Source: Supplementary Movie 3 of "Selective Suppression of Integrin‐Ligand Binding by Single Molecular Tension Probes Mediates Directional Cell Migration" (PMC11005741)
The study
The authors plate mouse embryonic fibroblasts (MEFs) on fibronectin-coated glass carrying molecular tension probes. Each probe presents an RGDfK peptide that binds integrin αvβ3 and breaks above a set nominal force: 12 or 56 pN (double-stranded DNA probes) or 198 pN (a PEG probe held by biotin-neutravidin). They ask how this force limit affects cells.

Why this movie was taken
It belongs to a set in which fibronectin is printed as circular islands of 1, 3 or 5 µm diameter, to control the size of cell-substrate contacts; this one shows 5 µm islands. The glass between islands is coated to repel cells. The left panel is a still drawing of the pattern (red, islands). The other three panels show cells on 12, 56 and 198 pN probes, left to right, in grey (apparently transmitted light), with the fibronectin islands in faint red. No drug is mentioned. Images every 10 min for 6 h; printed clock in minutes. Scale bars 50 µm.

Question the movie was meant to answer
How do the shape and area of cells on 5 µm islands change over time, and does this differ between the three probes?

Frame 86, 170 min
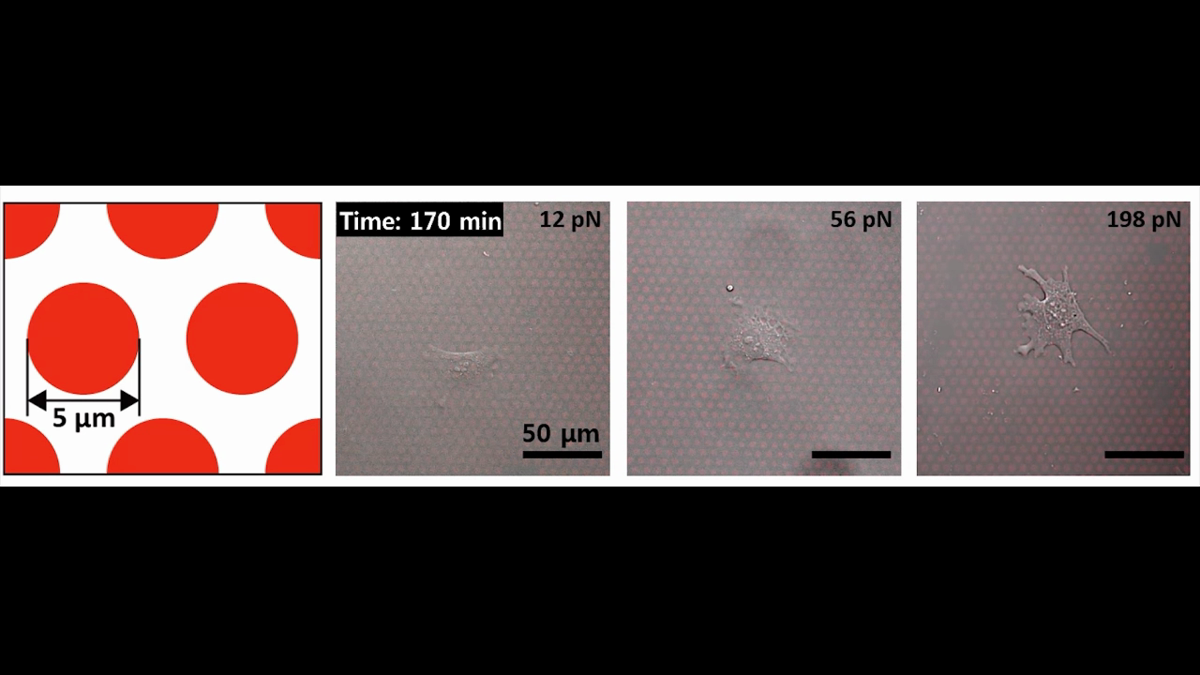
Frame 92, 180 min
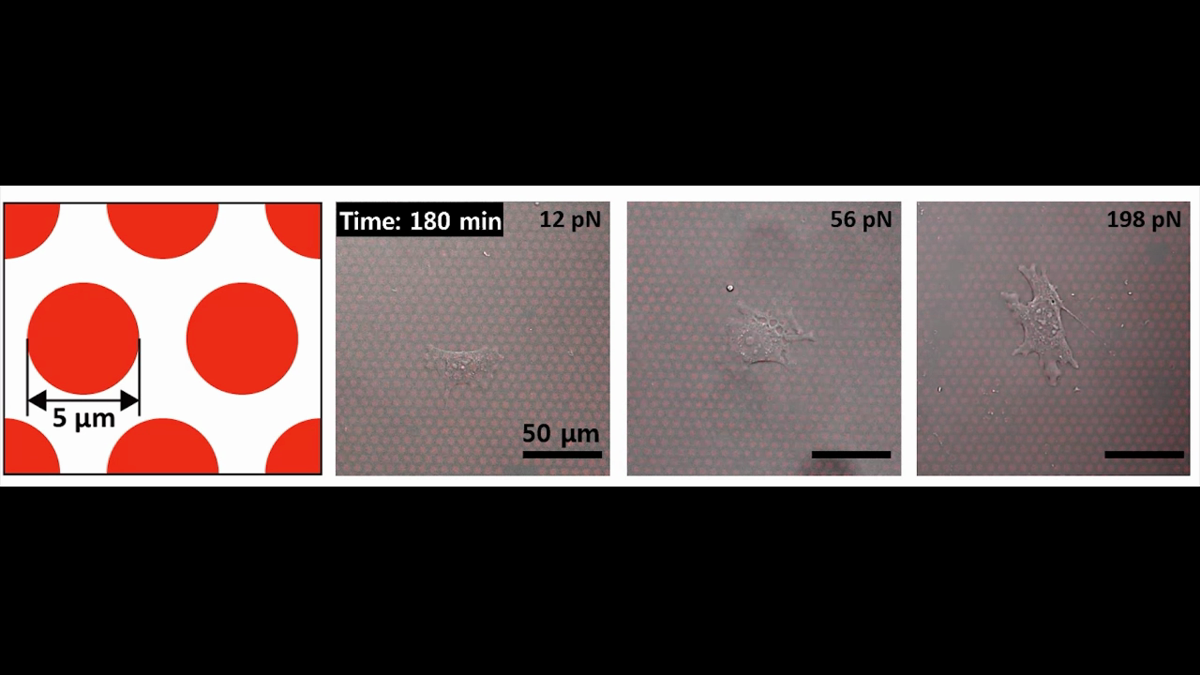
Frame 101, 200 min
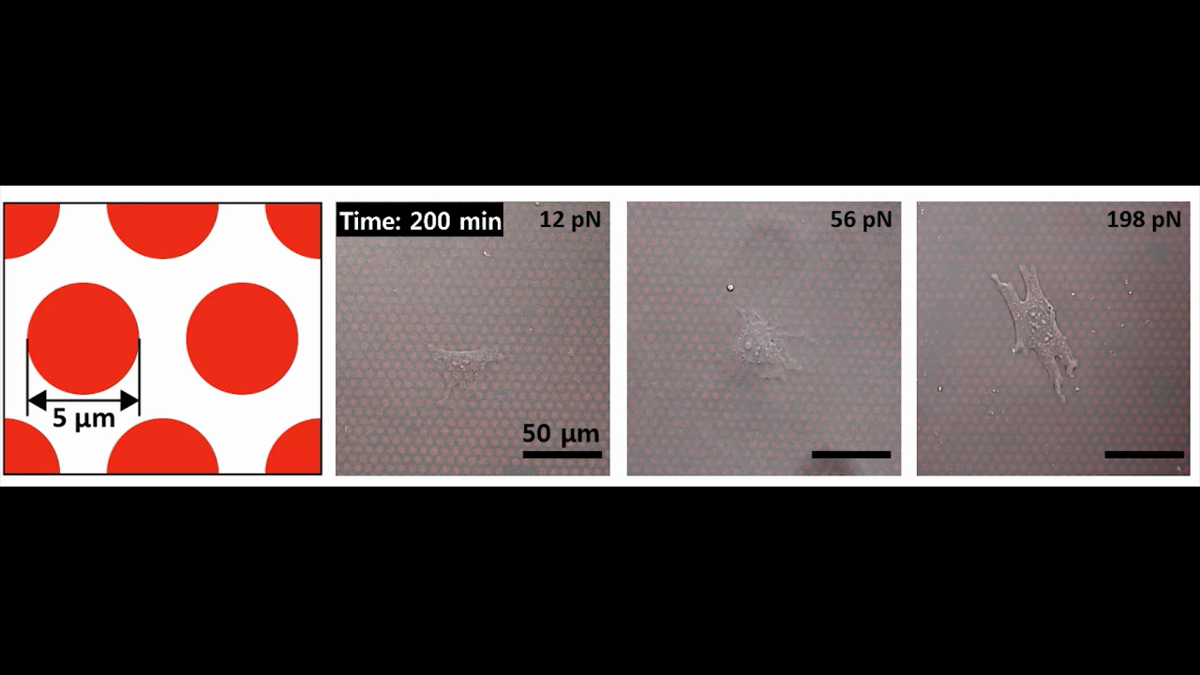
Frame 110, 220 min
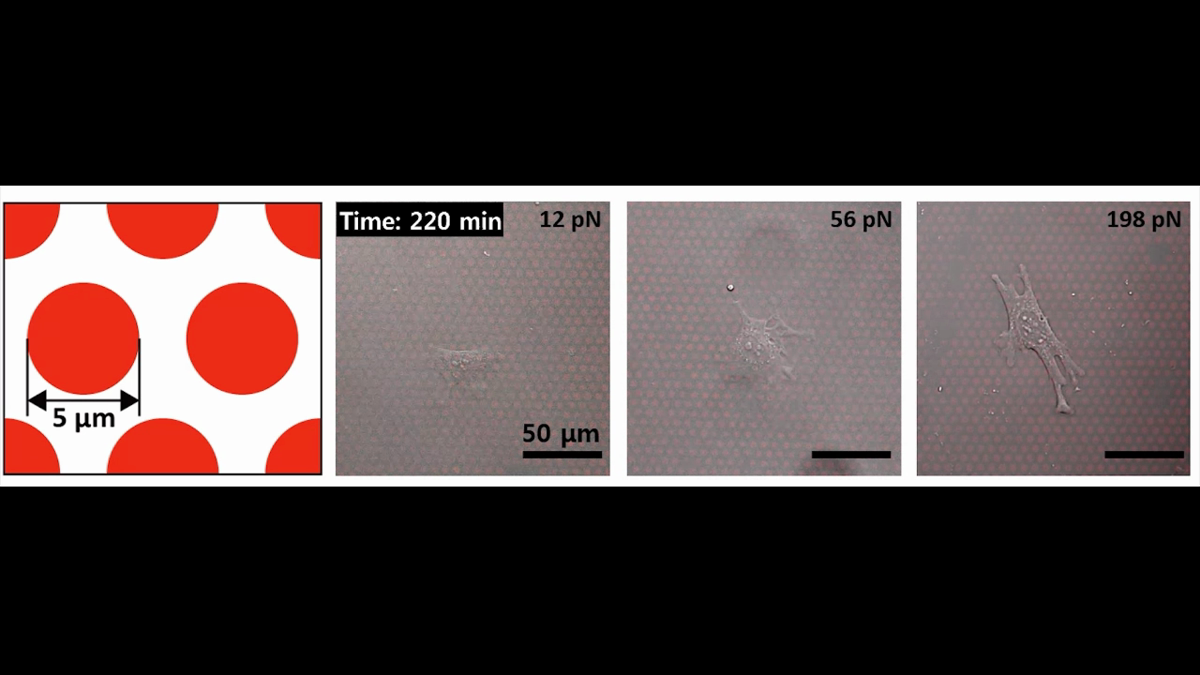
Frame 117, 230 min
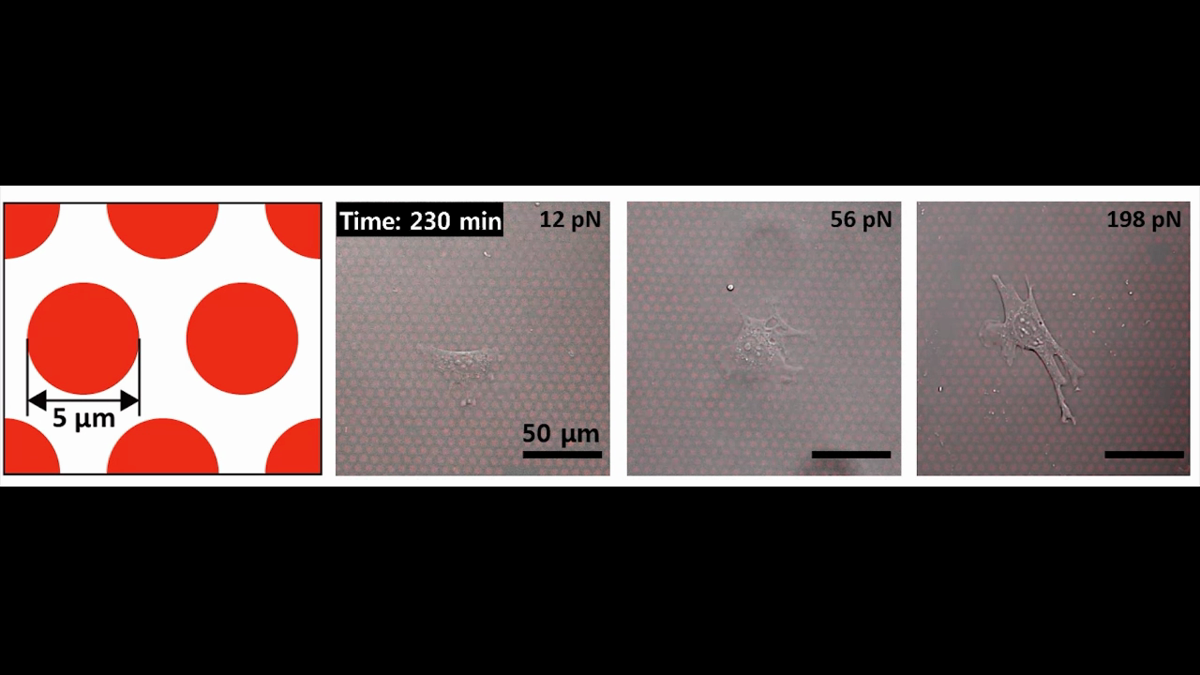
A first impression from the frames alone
Ring-shaped openings stay fixed over the island pattern for over an hour, possibly fenestrae or membrane cups set by single islands. Seen: open rings appear in the body at about 160-190 min. A larger opening stands at the base of the upper side arm from about 210 to 300 min. A smaller, dark-rimmed ring stands about two island rows from it, from about 230 to 330 min. Against the stuck particle beside the cell, both keep almost the same position while the corners around them are rebuilt. Both are roughly island-sized, and their separation fits whole island rows. Known: spread cells can open holes through their thin parts, and vacuoles can look similar in transmitted light. Inference: structures tied to the cytoplasm should drift as the cell is reshaped, so pinning to the glass suggests the pattern organises them. They may be holes held open between adhesions, or membrane cups on islands. The large one may form as two neighbouring processes join around a gap, because a second process appears beside the side arm at 180 min. The body hardly translocates, so vacuoles are not excluded. This goes beyond the earlier note, which only compared spacing.

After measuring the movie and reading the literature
Ring openings in one cell overlap adhesive islands
In one of nine fibroblasts examined, ring-shaped openings in the cell body overlapped single sticky islands, and one dark pit stayed within 0.8 µm of an island's centre for 100 minutes; whether these are holes, thin floors or vacuoles is untested, and the alignment is only suggestive.

What cannot be shown comes first. This is one cell in transmitted light, without sections or dyes, so holes, thin floors, membrane cups and vacuoles cannot be told apart, and the alignment was not clearly repeated in eight other cells.

A fibroblast on 5 µm islands can attach only at the printed spots and must span the repellent gaps. In the 56 pN cell, registered on the red islands (pitch 6.98 µm), the rings are real. At 160-190 min a row of bright-rimmed rings crosses the upper body, each enclosing or overlapping one island. From 230 to 330 min a dark pit lies within 0.8 µm of one island centre in 11 of 11 images, while one granule wanders about four times as much. The larger opening is less fixed than claimed: it shifts 2.1 µm, but over the same island.

A blind detector found nine persistent rings, all within an island radius, where 47% is expected by area. Sliding the whole lattice gives an equal fit in 1.8-3.0% of positions, but in 8-11% without removing the island overlay. So the rings overlap islands here rather than the gaps, against the idea of holes held open between adhesions.

The controls weaken it. Of eight other cells, five show no alignment, two have too few rings, and one, a rounded 12 pN cell on 1 µm islands, reaches 2% at two of three thresholds. With nine cells tested, one such value can arise by chance. Dark vacuole-like discs lie off the islands in a 198 pN cell, and the pit is far darker than background.

My reading, at about 45%, is that in this cell the pattern helps place the rings, with ridges over the gaps and thin floors or openings over islands. Chance overlap is at about 35%. The large opening may be a true gap, because it ends when a bay between two arms reaches its island, but its interior does not match bare background.

The paper measures area, and no passage found discusses openings. Its Fig. 2C shows an uncommented actin ring around one island for 56 pN; Supplementary Fig. 4C, with wider gaps, shows none. The nearest paper opened describes toxin-induced tunnels in endothelial cells. What remains new is small: rings overlapping single adhesive islands in one cell. More cells and an extracellular dye would decide.

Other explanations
1. Chance overlap of vacuoles or rings with islands: 35%. For: one of nine cells at about 2%; 198 pN cells carry similar dark discs off islands; the pit interior is much darker than background (-24 to -39 vs +3.5 over frames 118-160). Against: 9 of 9 rings on islands and a pit that stays put.
2. True through-holes, including the large opening as a gap between joined processes (a version of either reading; about 35% for the large opening). For: it vanishes at 310-320 min where a bay between arms reaches the same island. Against: its interior is darker (about -5 to -10) and more textured than bare background, though rim shading may cause this.
3. Membrane cups on islands: cannot be separated from thin floors in 2D.
4. Islands depleted by probe rupture: untested, no rupture signal in this movie.
5. Image artefact (overlay, compression, repeated frames): under 10%. Overlay brightens islands, opposite to dark centres; the same correction gives no island bias in 198 pN cells.

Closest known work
Opened, nearest: PMC5490010 (passages): toxin-induced transcellular tunnels in endothelial cells, opening like dewetting and edged by an actomyosin cable. Same: rimmed openings in thin cells. Differs: toxin, no adhesive pattern in the passages read. 
Opened: PMC7511357 (passages): endothelial cells and fibroblasts bridge gaps between fibronectin stripes. Same: membrane over non-adhesive gaps. Differs: protrusion at the edge, no rings on islands.
Abstract only: PMC9329332: ordered podosome arrays on circular IgG patterns, phagocytic. PMC4923853: stem cells on 2 µm dots, spreading and fate.
Left as new: only the overlap of ring openings with single adhesive islands over time, in one cell.

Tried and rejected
Brightness folded on the lattice: dominated by red overlay and shading. First blind detection on luma: overlay hides dark centres on islands and picks gaps elsewhere, so repeated with overlay removed. The random-draw p (0 of 5000) treats neighbouring rings as independent and is not relied on; the whole-lattice shift test replaces it. The late-subset p of 0.016 in the 3 µm 56 pN cell was chosen after the fact and is dropped; the full set gives 0.68. 'Holes between adhesions' is not supported in this cell: rings overlap islands. A check printed no output and was redone.

